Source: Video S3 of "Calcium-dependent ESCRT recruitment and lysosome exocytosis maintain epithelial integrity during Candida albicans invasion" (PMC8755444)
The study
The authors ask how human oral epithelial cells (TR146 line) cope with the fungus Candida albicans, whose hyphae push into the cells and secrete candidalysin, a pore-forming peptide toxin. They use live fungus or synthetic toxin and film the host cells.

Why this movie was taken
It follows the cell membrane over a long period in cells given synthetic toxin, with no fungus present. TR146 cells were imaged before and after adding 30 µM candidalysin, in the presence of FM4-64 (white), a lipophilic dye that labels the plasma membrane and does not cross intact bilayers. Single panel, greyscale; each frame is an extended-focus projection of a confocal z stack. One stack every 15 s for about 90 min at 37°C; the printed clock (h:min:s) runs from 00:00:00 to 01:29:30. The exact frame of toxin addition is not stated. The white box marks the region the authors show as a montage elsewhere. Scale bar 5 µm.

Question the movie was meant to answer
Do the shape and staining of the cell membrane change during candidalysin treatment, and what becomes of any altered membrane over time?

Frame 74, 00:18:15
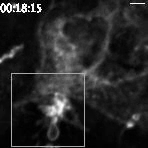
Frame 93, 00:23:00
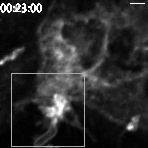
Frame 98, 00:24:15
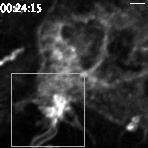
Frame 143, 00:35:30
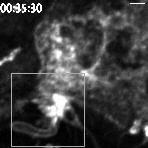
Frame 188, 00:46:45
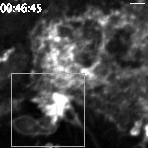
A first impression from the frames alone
One hollow membrane tube lengthens at near-constant speed and width, then balloons at its far end. Frames show a teardrop bleb become a hollow sheath that lengthens from about 5 to 14 µm at about 0.6 µm/min (18:45-32:00) with width near 3 µm. It then stops lengthening and swells distally to about 6 µm by about 43:00. Classical blebs inflate and retract within about a minute or two (established knowledge), so a tube growing for about 13 min is unusual. Steady length growth at fixed width needs a roughly constant supply of membrane area, since pure stretching of a bleb would thin it. Inference: membrane flows through the bright neck from the clump at a limited rate, a residual cortex, spontaneous curvature or tension sets the width, and that constraint later fails distally. Alternatives are a flattened sheet or a pre-existing collapsed process that reinflates, or tip adhesion pulling the tube out. The clump does not dim as the tube grows, but it is near saturation, so depletion could be hidden.

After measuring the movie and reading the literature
Toxin-induced bleb becomes long tube, then balloons
In one oral epithelial cell given the fungal toxin candidalysin, a single hollow membrane bleb narrows while growing to nearly three times its length over about 15 minutes, then stops lengthening and swells at its far end.

This account rests on one tube in one movie, seen only in projection, and the tests that would establish its cause could not be run: neck photobleaching, z slices and actin imaging. Neither of the two other movies shows a tube. Movie mmc3 shows one round bleb on a similar clump but ends early, and mmc2 has no membrane dye.

Cells wounded by pore-forming toxins push out membrane blebs and may shed them. Here a small ring appears at about 8 min beneath a clump of brightly stained membrane, becomes a teardrop by 15 min, then a long hollow tube whose far end swells.

The lengthening is real. Measured along its centreline, the bleb goes from about 5 µm at 18 min to 15 µm at 34 min, averaging 0.61 µm/min and slowing unevenly. It then stops. Within about 2 min its far end widens from 2.3 to 4 µm, and later reaches about 5.3 µm. Changes in image processing do not alter its size, and the tip's run along the frame edge hides little.

The first reader's constant width is wrong. Mid-tube width falls from about 2.9 to 1.8 µm before levelling. My first calculation, with one width per frame, suggested that volume hardly changed. A stricter slice-by-slice sum over nine settings contradicts this: volume rises 1.4 to 1.7-fold, area 1.9 to 2.4-fold and length 2.5 to 3.3-fold. Area therefore outpaces volume, but volume is near flat only from about 22 to 32 min, and only in six of nine settings. Before the tube stage volume doubled.

Added or unfolded membrane is inferred, because bilayers stretch little. Flow from the clump is plausible but untested: the clump saturates, and marks along the tube do not reveal where membrane enters. Tilting into the image plane could explain the fast start and part of the early volume gain. Lysosomes are not favoured as an early source, since surface LAMP-1 is not significantly raised at 30 min.

The paper prints this bleb's shapes in Figure S1C and says blebs do not retract and are 'extruded progressively', without naming or measuring the tube. Figure 4B shows a few elongated loops in a fixed cell with toxin and calcium. Figures 5-7 and S2 do not follow bleb shape over time. Melittin enlarges liposome area without volume, the nearest known physics. What remains new is modest: the timing and geometry of one bleb.

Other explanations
1. A slanted bleb tipping into the image plane (about 20% as main cause; it may explain the fast 1.1 µm/min step at f72-80 and part of the early volume gain). For: projections only, abrupt start. Against: steady growth for about 15 min, narrowing, and a sideways swing at f122-142 without a matching length change.
2. Tip adhesion or traction pulls the tube out (about 12%). For: narrowing while lengthening. Against: the tip is rounded and sweeps freely; the area gain still needs supplied membrane.
3. Pressure-driven bleb or growth at fixed width, as first proposed (about 10%). For: volume does rise 1.4-1.7-fold and doubles before f73. Against: width falls, and fixed width would need volume to rise with length, x2.5-3.3. Pressure fits the later balloon better.
4. Flattened sheet or pre-existing process reinflating (about 6%). Against: a small ring appears at about f34 and enlarges continuously. A flat tube cannot be excluded without z slices.
5. Focus, gain or encoding artefact (about 2%). Against: unchanged geometry across differently processed frames, and Figure S1C shows the same shapes.

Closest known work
Nearest opened:
- PMC8755444 (source): same single tube in a montage. Left as new: rate, narrowing, plateau-then-balloon timing, area against volume.
- PMC3705284 (opened): melittin on giant liposomes 'increased their membrane surface area, but not their internal volume', and the authors say such imbalance should give tubulation or pearling. Same kind of physics; cell-free, and here volume also rises.
Others opened:
- PMC1790702: peptides grow tubes in giant vesicles without energy, but inward.
- PMC3931818: streptolysin O; discusses pore-induced buds elongating into nanotubes that pinch off; nanoscale, no such kinetics.
- PMC8037347: listeriolysin mutant, blebbing at 40 s and vesicle release at 60 s; no slow tube in passages read.
- PMC12847973: candidalysin removed by vesicle shedding; no tube in passages read.
Abstracts only: PMC8371123 and PMC6345885 (calcium/TMEM16F membrane expansion), PMC12242410 (glycocalyx tubes).

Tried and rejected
- Constant width: rejected.
- Near-constant volume through the whole growth phase: my own first reading, rejected by slice-by-slice integration.
- Base or tip insertion from features along the tube: one curvature band moves outward, a bright spot stays fixed; no conclusion.
- Clump depletion: not measurable, saturated.
- Processing switches as cause: rejected.
- Tip hidden beyond the frame: largely rejected.
- Automatic length after f146: discarded.
- Second example by movie: none; mmc3 only reaches a round bleb.

